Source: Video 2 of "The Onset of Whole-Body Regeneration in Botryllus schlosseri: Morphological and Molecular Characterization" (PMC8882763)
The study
The authors surgically remove all zooids (the adult individuals) and their peribranchial buds from colonies of the tunicate Botryllus schlosseri. What stays is the tunic, a soft shared matrix, with its network of blood vessels ending in blind tips called ampullae. They then study the early response to this injury with RNA sequencing, live imaging and microscopy.

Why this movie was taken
It accompanies the description of how the whole colony responds to the surgery. It is a single-panel colour macro time-lapse of a dissected colony, with no fluorescent marker. Colonies were kept at 18°C in filtered seawater and photographed with a 100 mm macro objective every 5 min for up to 8 days. The frames are labelled "0 to 8 days after injury"; there is no running clock. Scale is not given.

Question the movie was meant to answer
What happens to the colony's blood vessels and ampullae in the days after all zooids and buds are removed?

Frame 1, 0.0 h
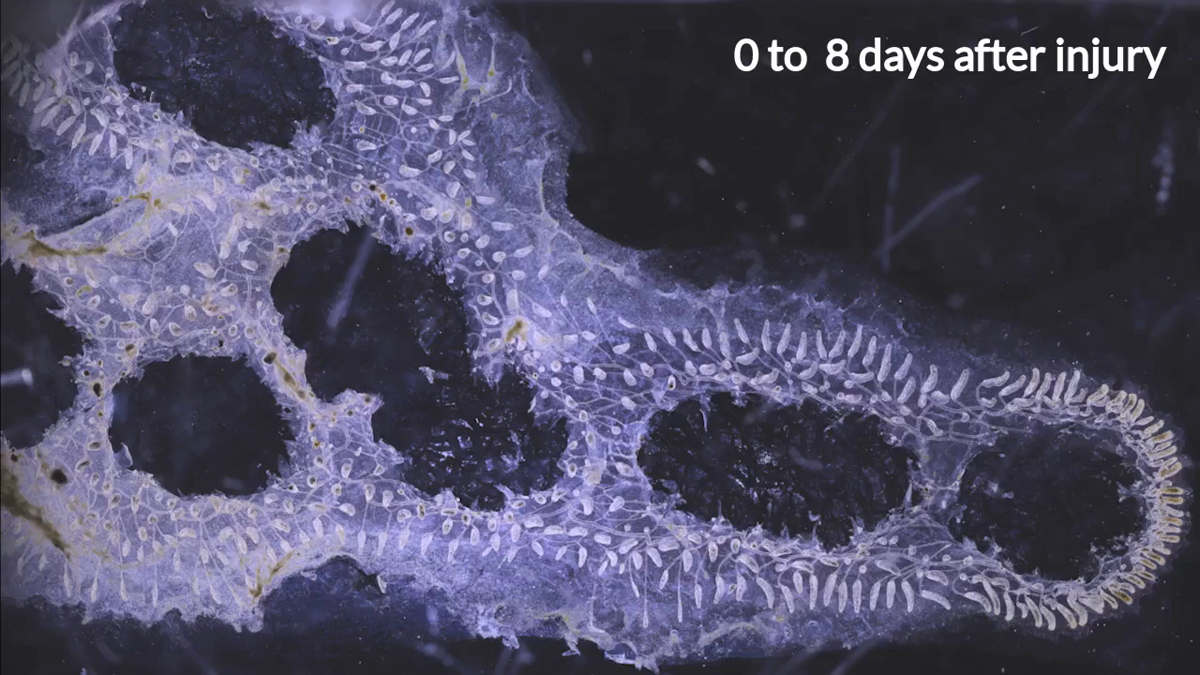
The colony has just lost its zooids and buds, leaving a tunic and a shared vascular network without the animals that normally fed and perfused it. The tunic is a cellulose-rich matrix populated by cells. Through it run vessels lined by a single epithelial layer of epidermal origin, carrying haemocytes between zooids and out to the ampullae. In intact colonies, zooid hearts drive most of this flow and reverse it periodically. The ampullae also contract, store blood cells, and help the margin adhere and spread.

The ragged-edged gaps mark where the zooid systems were cut out, so the vessels that served them must have been severed there. Between the gaps, bridges of tunic keep a fine vascular mesh. The ampullae still have their pre-surgery layout: slender, finger-like and separate, they form a palisade facing outward around the colony tip and flanks, while shorter ones are scattered inside. Their plump profiles suggest that they still hold blood, though one frame cannot show flow or contraction. The dark deposits in some ampullae and bridges are probably pigment cells or debris. Small pale scraps also cling to some gap edges, including the corner just before the tip, so fragments of the excised animals may remain outside the vessels.

The experiment asks whether this heartless network can seal, keep blood moving and remodel, and whether what remains, vessel cells or leftover tissue, can rebuild a body.

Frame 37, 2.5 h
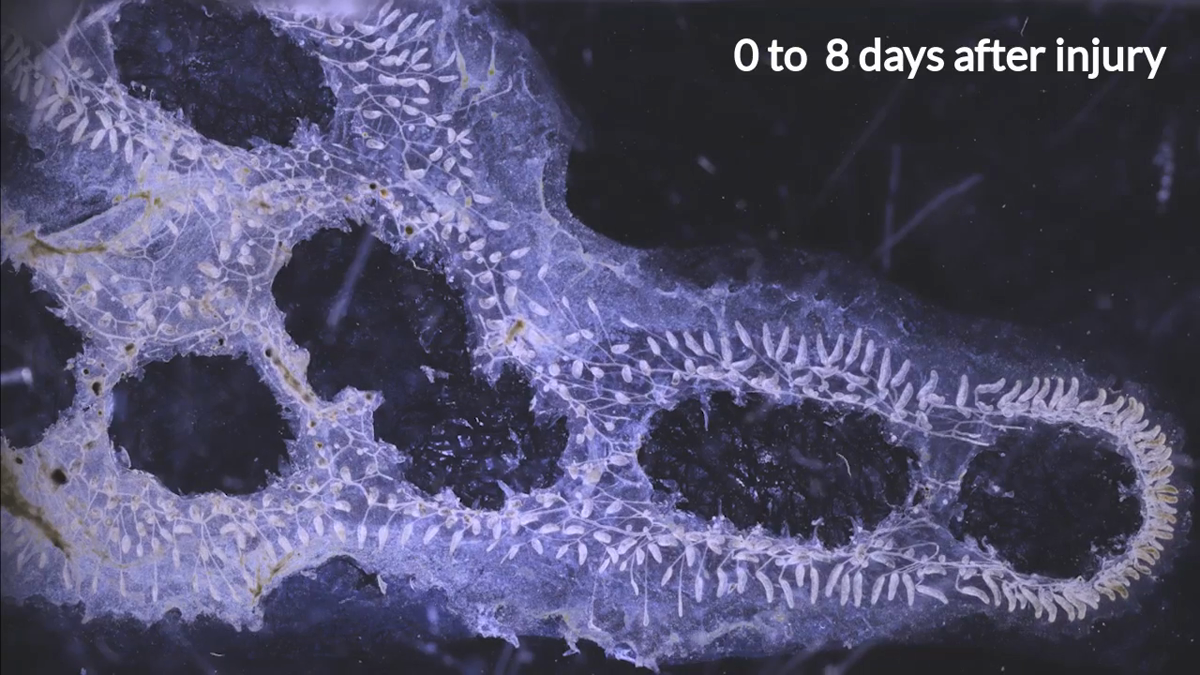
The vascular network has begun to pull itself together inside a tunic that is barely changing. Around the colony tip, the ampullae draw slightly inward from the margin and crowd together, several becoming bent. Deeper in the colony, many that looked like short, rounded profiles now lie as elongated bulbs on visible stalks, and the connecting vessels look thinner and straighter, most clearly beside the bridge between the last two gaps. The shift builds gradually, while the cut edges and outer tunic hold their positions, so the vessels are moving relative to their matrix.

Tension in the vessel epithelium is the likely cause, since these cells are contractile in this species. Severing the vessels also probably lowered internal pressure and removed anchorage at the zooids, so passive recoil could contribute. The ampullae remain plump, which argues against wholesale drainage, though the frames are too sparse to show blood flow. The surgical gaps have not visibly closed, so vascular rearrangement precedes any obvious tunic repair.

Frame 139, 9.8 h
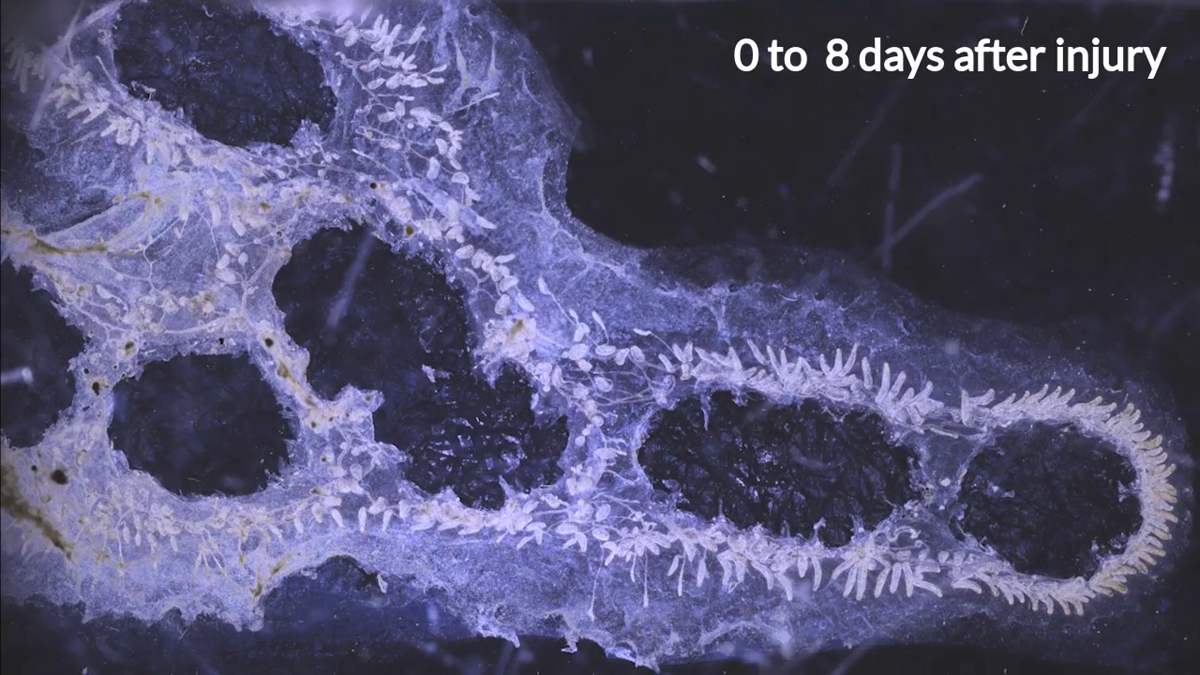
The vessels keep retracting, gathering their ampullae into dense clusters while the tunic holds its shape. Along both flanks, the evenly spaced palisade collapses progressively into crowded bands beside the surgical gaps, leaving a wider ampulla-free strip of tunic outside them. In the older part of the colony, ampullae that hung on long stalks now sit close to the parent vessels, and much of the open mesh has condensed into tangles. A few long-stalked ampullae lag behind, so retraction is not uniform. At the tip, the ampullae stay in a tight row, but many now look slimmer and straighter.

Most ampullae keep their bulb or finger shape while their spacing shrinks, so shortening of the connecting vessels, rather than loss of ampullae, best explains the crowding. Along the elongated gap and tip, the palisade's outer limit moves about as far inward in these seven hours as in the first two and a half, so retraction has slowed but not stopped. Contraction sustained over hours, with loosened attachment to the matrix, is probable; recoil relaxing slowly through a soft matrix would also slow like this and is not excluded. Crowding could bring severed branches close enough to reconnect, but no fusion is resolved here.

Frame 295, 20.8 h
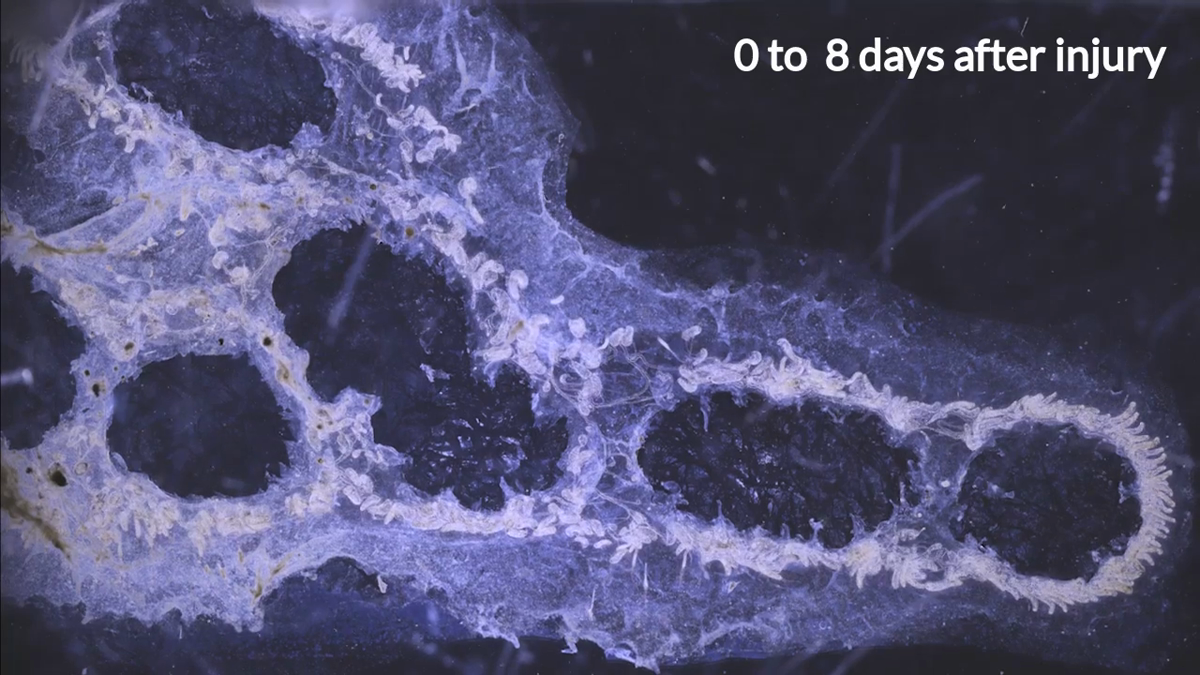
The ampullae now fold into the vessels that carry them, turning the flank palisades into compact, rope-like cords. Around the elongated gap next to the tip, outward-pointing fingers shorten or tilt progressively until most lie flat against the gap margin. The older side condenses first and the stretch nearer the tip follows, while the outermost ampullae still form a recognisable row. By the end, many ampullae are bent or hooked, so the retraction now deforms the ampullae as well as drawing them together.

The tunic outline and gap edges hardly move, which again separates vascular contraction from wound closure. Bending probably reflects continued pulling at the ampullar bases while the tips are crowded or still gripped by matrix; a few stalked stragglers fit uneven release. In other work on this species, disrupting collagen cross-linking made vessels retract, so weakened matrix adhesion is plausible here. The bright, bulky cords argue against wholesale vessel loss, but neither flow nor fusion can be established.

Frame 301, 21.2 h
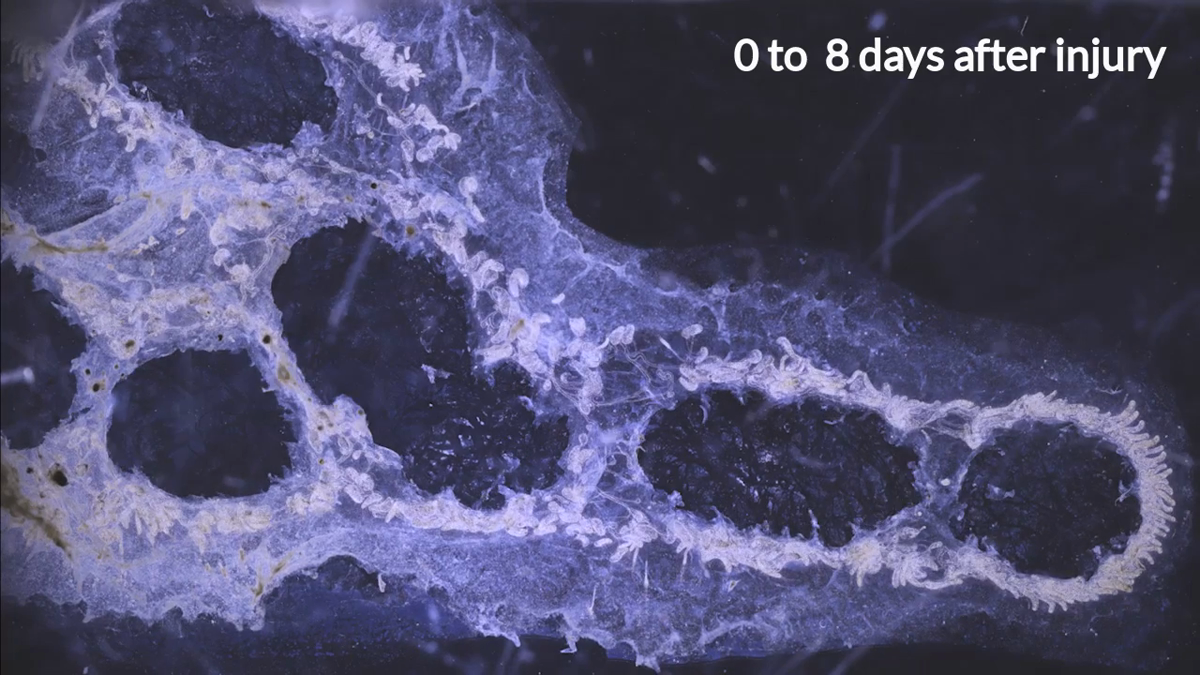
The tunic gives way locally at one cut edge, while the vascular network barely changes over these roughly 20 minutes. On the bridge between the two interior gaps, a soft bulge flattens. Just beyond it, an angular lobe with a pigment deposit in it draws back toward the bridge and takes on a rounder outline, and a small tag appears on the opposite edge. The rim of the smaller gap along the broad older bridge also edges outward, while deposits in the narrow bridge's core move little, so free margins are shifting or folding rather than the whole colony contracting.

The whole scene, tip included, shifts and rescales very slightly in the same step, which points to a disturbance of the dish or its water. That would nudge or settle loosened margins and makes cellular contraction in the tunic unnecessary, though it cannot be ruled out. It is not evidence of wound closure. The ampullae around the gaps and at the tip keep their crowded, bent arrangement, as expected if vascular retraction is a process of hours.

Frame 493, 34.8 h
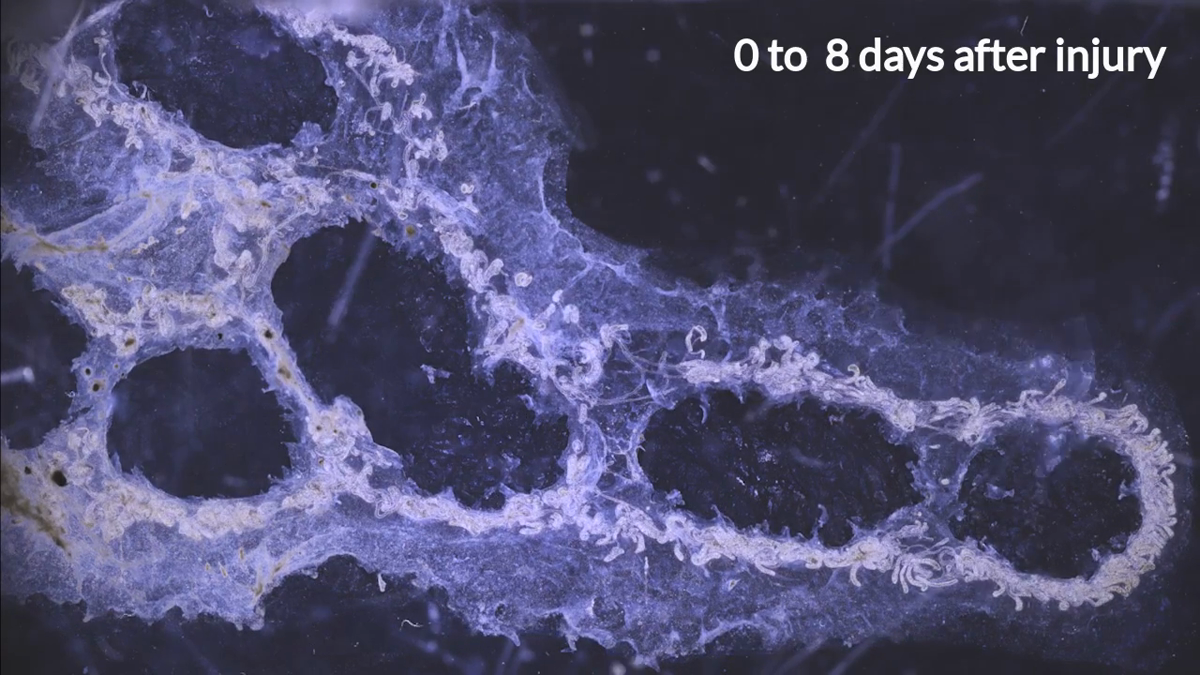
The tip, the last stretch with an orderly palisade, now joins the vascular collapse. Its ampullae first tilt and pack together, then curl until the regular fringe becomes a matted cord. On the flanks near the tip, many ampullae become slender hooks, while around the large interior gap they look more creased and tangled. The bridge between that gap and the elongated one loses much of its ampullar crowd, exposing fine strands in translucent tunic. A few rounded bulbs remain beside the large gap, apparently stranded from the main cord.

Continued contraction of the vessels probably buckles ampullae whose tips are still held by matrix. The slimmer profiles also suggest that some are losing blood volume or being remodelled, so deflation may now add to the shortening inferred earlier; cell death or local tissue loss cannot be excluded. The gaps stay open and the tunic largely keeps its outline, so compaction still precedes visible wound closure. Neither vessel fusion nor renewed flow is resolved.

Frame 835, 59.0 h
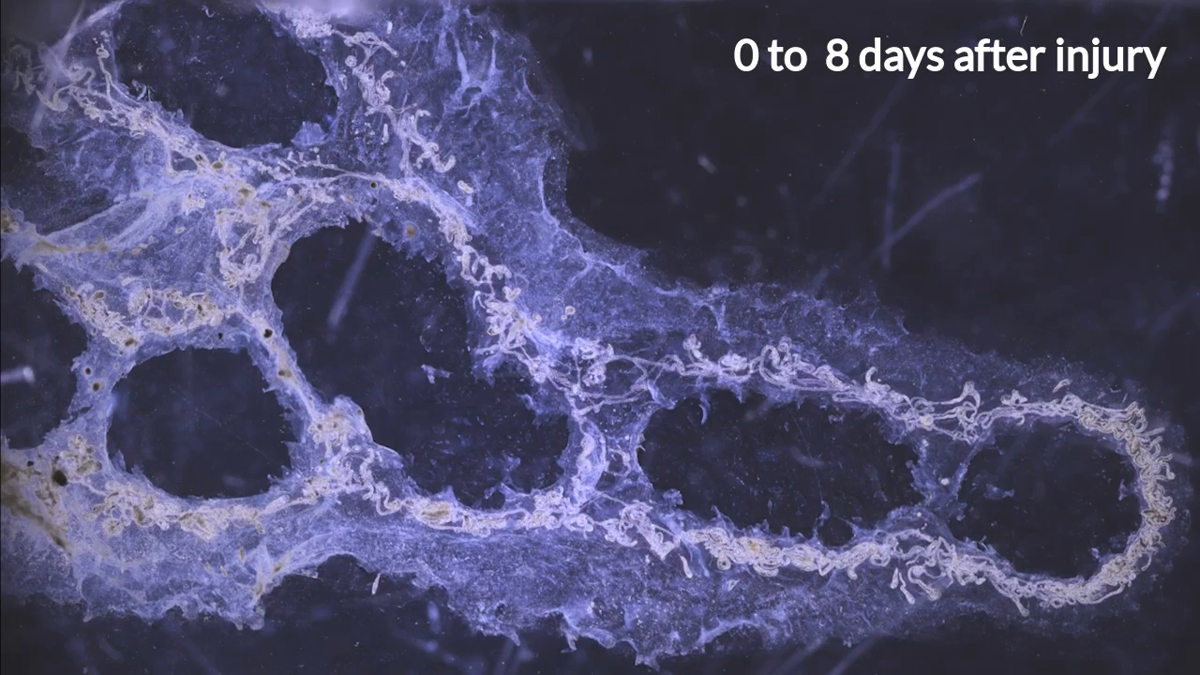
The network shifts from gathering its ampullae to thinning them. Plump, packed profiles narrow gradually into creased, winding tubes, so the cords on the older side open into loops with tunic visible between them. The tip thins too, its outward fingers becoming shorter and more contorted, and pigmented material grows more obvious there towards the end. Straight, slender vessels across the bridges suggest lines still under tension.

As the dense knot at the junction just before the tip loosens into separate curved tubes, from about 47 h, it uncovers a compact, pale rounded body with vessels running to it. A warm-toned patch also emerges in the cord on the opposite flank beside the elongated gap. Neither looks like an ampulla. Companion enlargements of this colony mark both sites, tracing the first back to a scrap on the gap edge, so they are probably early regenerating bodies, though aggregated haemocytes could look similar here.

Narrowing strengthens the deflation suggested earlier: shortening alone should not make the ampullae narrower. Blood has probably been displaced or lost, perhaps with epithelial shrinkage or cell death. Several stranded bulbs beside the large gap shrink or disappear, and an ampulla-like piece near the tip lies apart from the cord, either disconnected or on an unresolved stalk. The surgical gaps remain open, and no fusion is visible.

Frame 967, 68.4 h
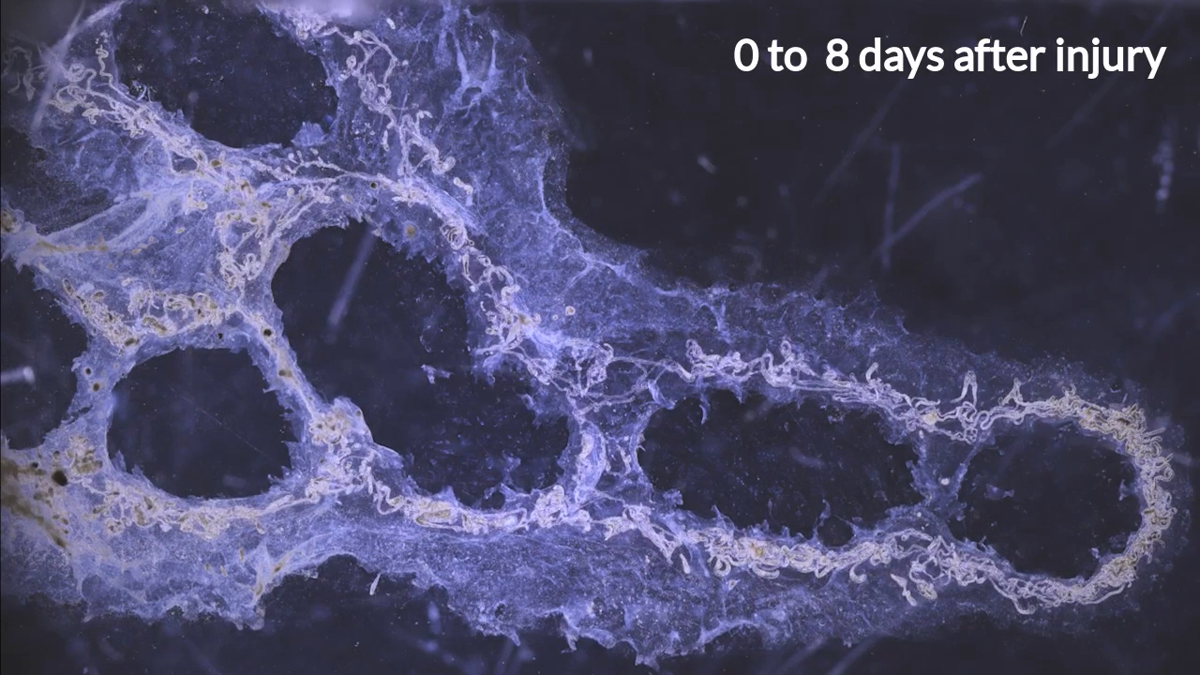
The vessels and ampullae keep thinning, but the network now holds its position, so slow shrinkage has largely replaced large-scale retraction. Along the older branches and the outer side of the large gap, crowded ampullae narrow gradually into slender, looping tubes, leaving more clear tunic between them. The tip lags: its ampullae remain matted, but they grow more creased and their outward fingers less distinct, with brownish material among them.

The two compact bodies go the other way. The rounded one at the junction just before the tip stays distinct and gains a warmer tone, while the pigmented patch in the cord on the opposite flank roughly doubles in area. Persistence and growth as neighbouring ampullae shrink fit regenerating tissue better than passive trapping, but accumulating pigment cells could contribute.

The straight vessels at the junction beside the large gap keep much the same paths throughout, so this mesh is persisting rather than breaking up. Continued loss of blood volume, with probable shrinkage of the vessel epithelium, fits narrowing without much displacement; cell death could contribute but cannot be seen here. A small rounded bulb stranded in the tunic also persists. The gap edges stay nearly fixed, and no fusion is resolved.

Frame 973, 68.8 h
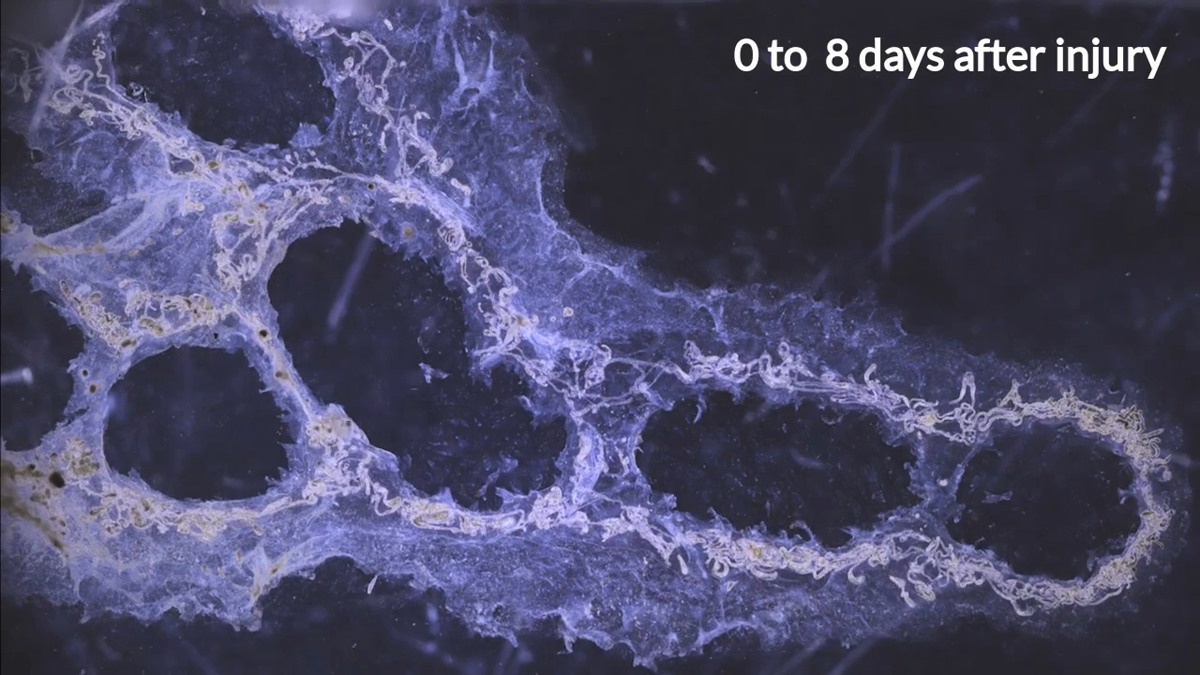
The vascular network keeps its form over these roughly 20 minutes, and the tissue does not slip as a whole. Everything in view, from the older end to the tip and including a loose fragment in the large gap, shifts and enlarges slightly together, as a change in water level or dish position would make it appear. Neighbouring loops keep their calibre and arrangement, and the compact bodies at the junction before the tip and in the opposite cord are unchanged.

One part moves independently: at the tip-ward end of the bridge between the two interior gaps, the lobe holding a clump of ampullae deforms. Its crest drops inward, a dark deposit at its edge moves toward the clump, and its outline rounds. This is the same loose lobe that shifted earlier, so a weakly held flap has probably been nudged again by the disturbance. Contraction of tunic cells or release of local tension is possible but not needed. The gaps stay open, and no fusion is resolved.

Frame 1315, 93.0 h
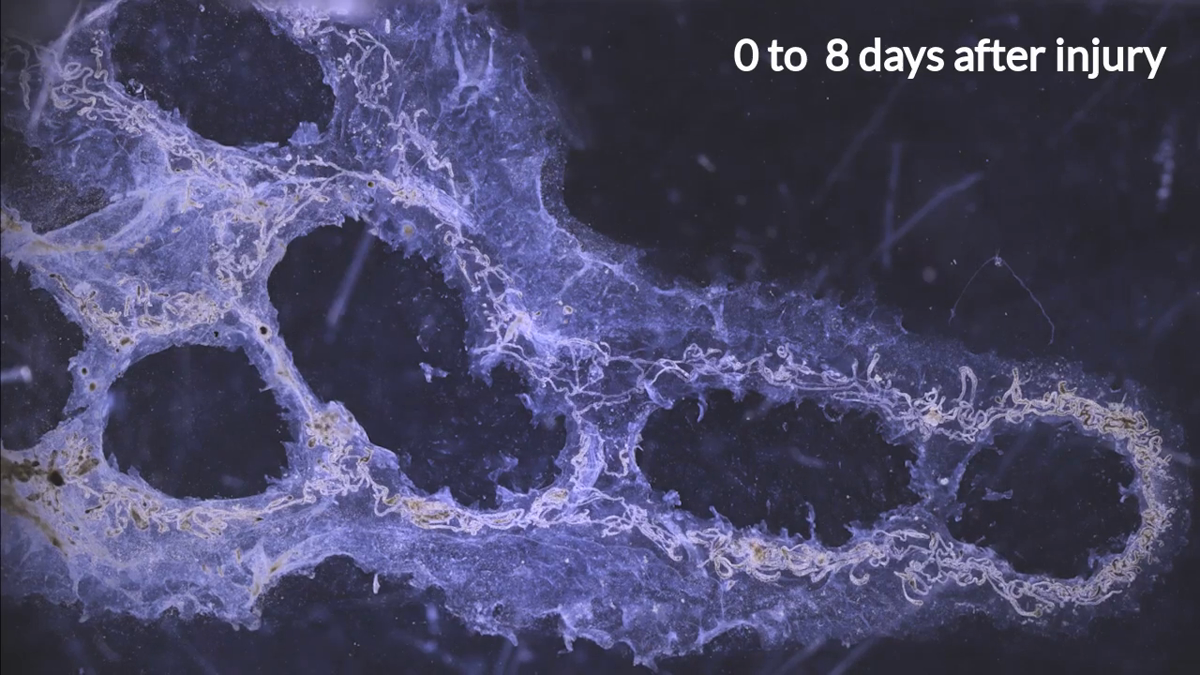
The vascular network keeps shrinking in calibre without losing its overall layout, and the thinning now reaches the stretch between the large and elongated gaps. On the outer flank there, the plump ampullar clumps dwindle steadily into thin, winding threads, most obviously up to about 81 h. At the neighbouring junction, small knots and some fine branches fade while a few winding vessels stay distinct, so the mesh is probably simplifying as some lines shrink and others persist. On the opposite flank, the ampullae stay denser but narrow into separate curls. Ongoing loss of blood volume and epithelial shrinkage, with possible cell death, remains the best explanation.

The compact bodies persist among these thinning tubes. The one at the junction before the tip becomes less round and starts to show brownish pigment, and the pigmented patch in the opposite cord nearly doubles. A third pigmented cluster, including a filled tube, gathers in the cord beside the large gap. The first two are probably regenerating; the third could simply be pigment cells and debris packed into vessels, as seems likely for the dark filling in a small bridge vessel from about 85 h and at the older end. The tiny stranded bulb still persists. The gaps remain open, and neither flow nor fusion is resolved.

